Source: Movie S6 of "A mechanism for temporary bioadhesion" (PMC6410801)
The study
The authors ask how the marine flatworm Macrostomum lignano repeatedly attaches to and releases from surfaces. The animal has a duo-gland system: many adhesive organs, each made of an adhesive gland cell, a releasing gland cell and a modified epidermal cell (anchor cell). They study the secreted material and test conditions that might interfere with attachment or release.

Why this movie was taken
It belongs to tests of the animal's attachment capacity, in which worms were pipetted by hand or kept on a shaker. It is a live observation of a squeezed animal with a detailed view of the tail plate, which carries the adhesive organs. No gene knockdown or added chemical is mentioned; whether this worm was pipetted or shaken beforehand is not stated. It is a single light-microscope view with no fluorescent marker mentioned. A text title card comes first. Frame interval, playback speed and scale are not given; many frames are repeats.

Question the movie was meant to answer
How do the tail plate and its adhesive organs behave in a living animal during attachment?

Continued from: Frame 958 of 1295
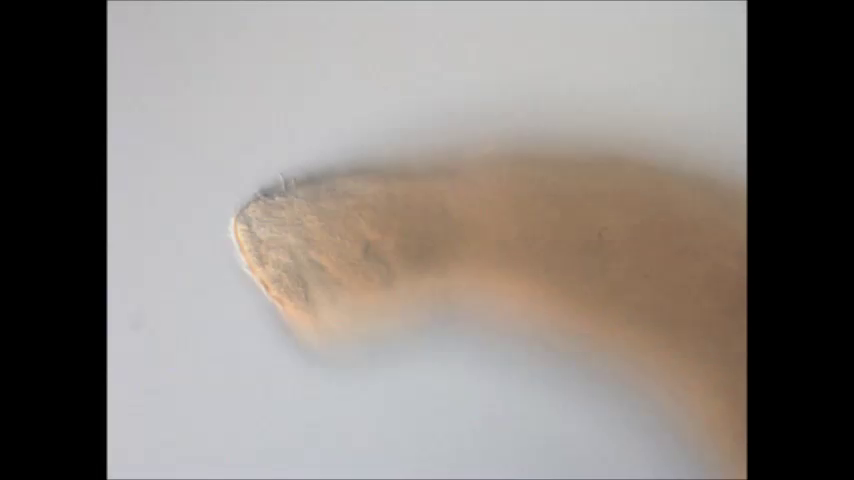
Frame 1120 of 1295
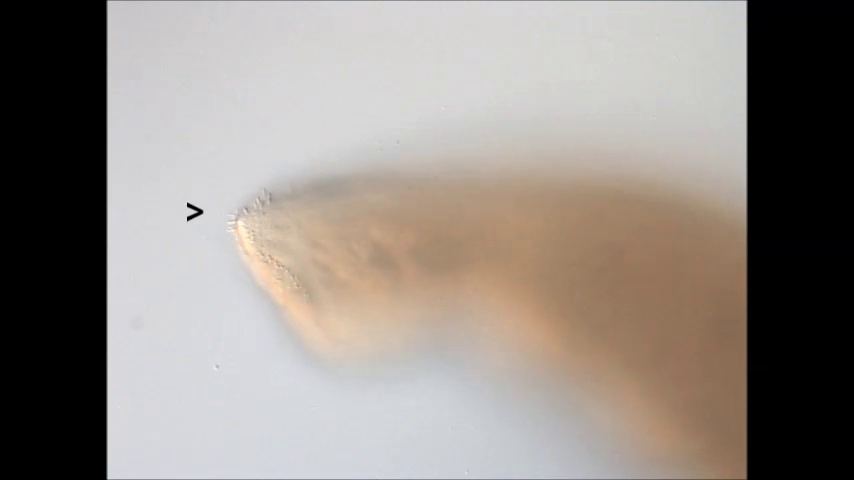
The worm keeps its tail plate in almost the same posture, and its marked corner is probably the part reaching the glass, with only a small group of adhesive organs placed to hold. The focus moves up into the body, bringing the trunk surface and headward flank processes into view, then returns past the tail, so most of the change is optical. At the last level, the corner's finger-like tips sharpen together with fine particles probably lying on the glass, while the trunk blurs.

A row of small tips, probably papillae over anchor cells, runs from that corner just inside the oblique rim, with soft tissue beyond it. This fits the ventral horseshoe. The row fades toward the opposite corner, so the tail plate is probably tilted, touching with one end.

The corner stays put while the trunk shifts only slightly, too little to prove load. No release or handover occurs.

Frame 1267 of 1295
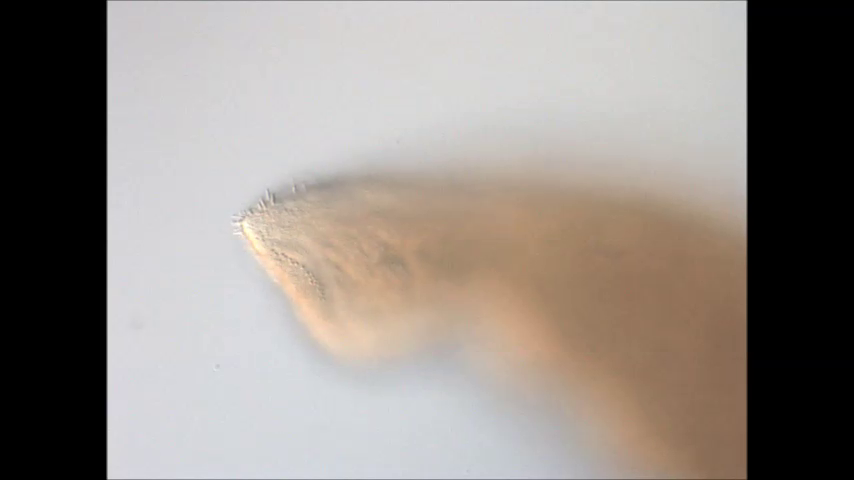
The worm's tail plate stays still for most of this interval, then late on the oblique rim and its row of adhesive papillae shift headward, hinging around the marked corner. The corner's finger-like tips move far less than the row relative to a still particle, probably on the glass. Body muscles are probably pulling the tail against a few organs still glued there. The slight headward slip of the corner leaves two readings: soft tissue giving under load, or a grip starting to fail. The corner is still angular, so full release is not shown.

The papillae along the rim travel with the tissue, so they are not firmly held by the end. If they were glued earlier, they let go before the corner, which would be sequential release, but they never visibly resisted a pull. The sharpening and softening of cilia and papillae before this is focusing, not organ activity. A new group taking over the hold remains unproven.

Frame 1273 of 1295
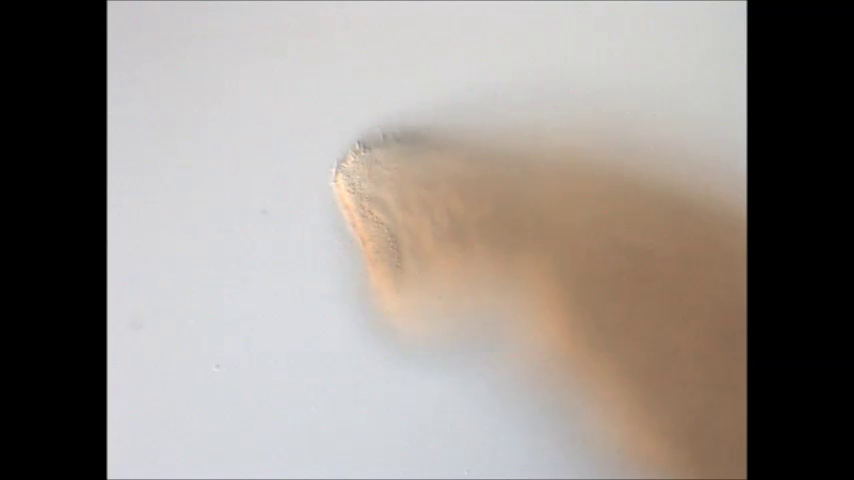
The worm's last corner has lost its grip, and the tail snaps back toward the trunk. The corner and its finger-like tips move well headward and toward their own flank past an unmoved particle. Most of this recoil comes first, then it slows. The row of papillae travels along as the rim swings steeper, while the thick trunk hardly moves, so the shortening is mainly in the tail. Of the two readings I left open, a failing grip now fits better than soft tissue giving way.

The headward direction fits stored tension and longitudinal muscle shortening the tail, so tearing again cannot be separated from release by secretion. A faint spot now lies on ground the tail had covered, and it stays put as the tail leaves. It sits inward from the finger-like tips, by about a sixth of the length of the rear rim, so it is not where the loaded organs appeared to touch. It could still be glue from other organs, but uncovered debris is at least as likely.

The row shifted before the corner was lost, consistent with sequential release within one hold, but no new organs take over here.

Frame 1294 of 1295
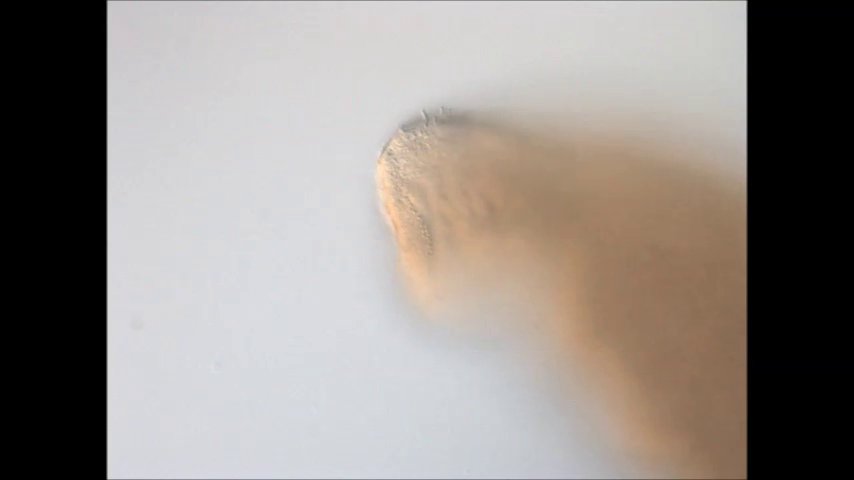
The worm's tail is now free and finishes its recoil. The former corner keeps moving headward, quickly at first and then slowing until it almost stops, so the slowing I noted earlier was not yet the end. As it goes, the corner rounds off, the row of papillae bends inward, and the rear rim becomes slightly wavy. Relaxing stretched tissue, probably helped by longitudinal muscle shortening the tail, would produce this slack epidermis. No organ resists the movement, and the long flank processes, probably sensory cilia, travel with the tissue.

The faint spot stays put, then fades together with the reference particle as the focus leaves the glass. It therefore probably lies on the glass, but a glue footprint and debris remain indistinguishable.

The movie ends with small parts of the rim holding and releasing repeatedly. That is compatible with the authors' sequential use, and within this hold the row moved before the corner, but a handover between followed groups of organs was never visible.

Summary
*Macrostomum lignano* sticks by its tail plate, where each adhesive organ combines an adhesive gland, a releasing gland and an anchor cell. From other work, Mlig-ap2 binds the surface, Mlig-ap1 joins it to the cell, and releasing-gland secretion is proposed to break that join [PMC8621496]. Times are frame numbers, as no interval is given.

The movie has three clips, but the second (about 517–934) replays the first, so the worm makes three apparent holds, each through a small part of the rim. In the first, one corner stayed fixed while the trunk swung, thinned and thickened, then let go just before 253 (replayed near 655). The tail rounded up, rolled its rim and was drawn headward, and a corner held again from about 300, on glass about a quarter of a tail-plate width away. It was free by 496 (replayed at 895–922). In the third clip, a corner probably held from about 952, although load showed only near 1267. It failed by 1273, and the tail recoiled until 1294.

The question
The movie answers the question partly. It shows clearly that a few organs at one corner can hold the tail while body muscles pull on it: the corner shifts by only a few hundredths of the tail-plate width as the trunk thins to half its width and then more than doubles (142–241), or as the headward rim sweeps inward (301–487). Many neighbouring papillae move with the tissue, so most seem unloaded at any one time. Other observations agree that only a few organs serve one adhesion [PMC4016567]. Yet in the paper's Movie S1 a control worm keeps a much longer stretch of rim nearly in place as its trunk swings, so broad holds may also occur. Release is quick, and the tail then rounds up (253, 496, 1273–1294).

Sequential use is supported but not shown. Small groups hold in succession, and in the last hold the row moved before the corner (1267–1273). No group was followed from one attachment to the next. Glue, secretion and individual gland cells cannot be seen.

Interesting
First, the tail moved rearward after one release (253) but recoiled headward after two (496, 1273). The first came while the trunk was thick and pushing the rim rearward. The worm may free itself chemically in some cases and tear or peel loose in others. I am fairly sure of the directions, but three events are few and the cause is unknown. Measuring pulling force and staining what is left on the glass, with and without releasing-gland function, would test this.

Second, long flank processes stand just headward of the holding corner (958, 1294). They are probably sensory cilia, which could let the worm feel the surface before gluing, but some may be papillae seen in profile. The processes are clear; their identity and function are guesses. Electron microscopy and calcium imaging during touch, then local ablation, would test it.

Third, a faint spot stayed on glass the tail had covered in the last hold (1273). It could be a footprint, but it lies inward from the tips that seemed loaded, and debris is at least as likely. My confidence is low. Lectin or antibody staining of the same spot would decide, and counting dots would estimate how many organs one hold uses.

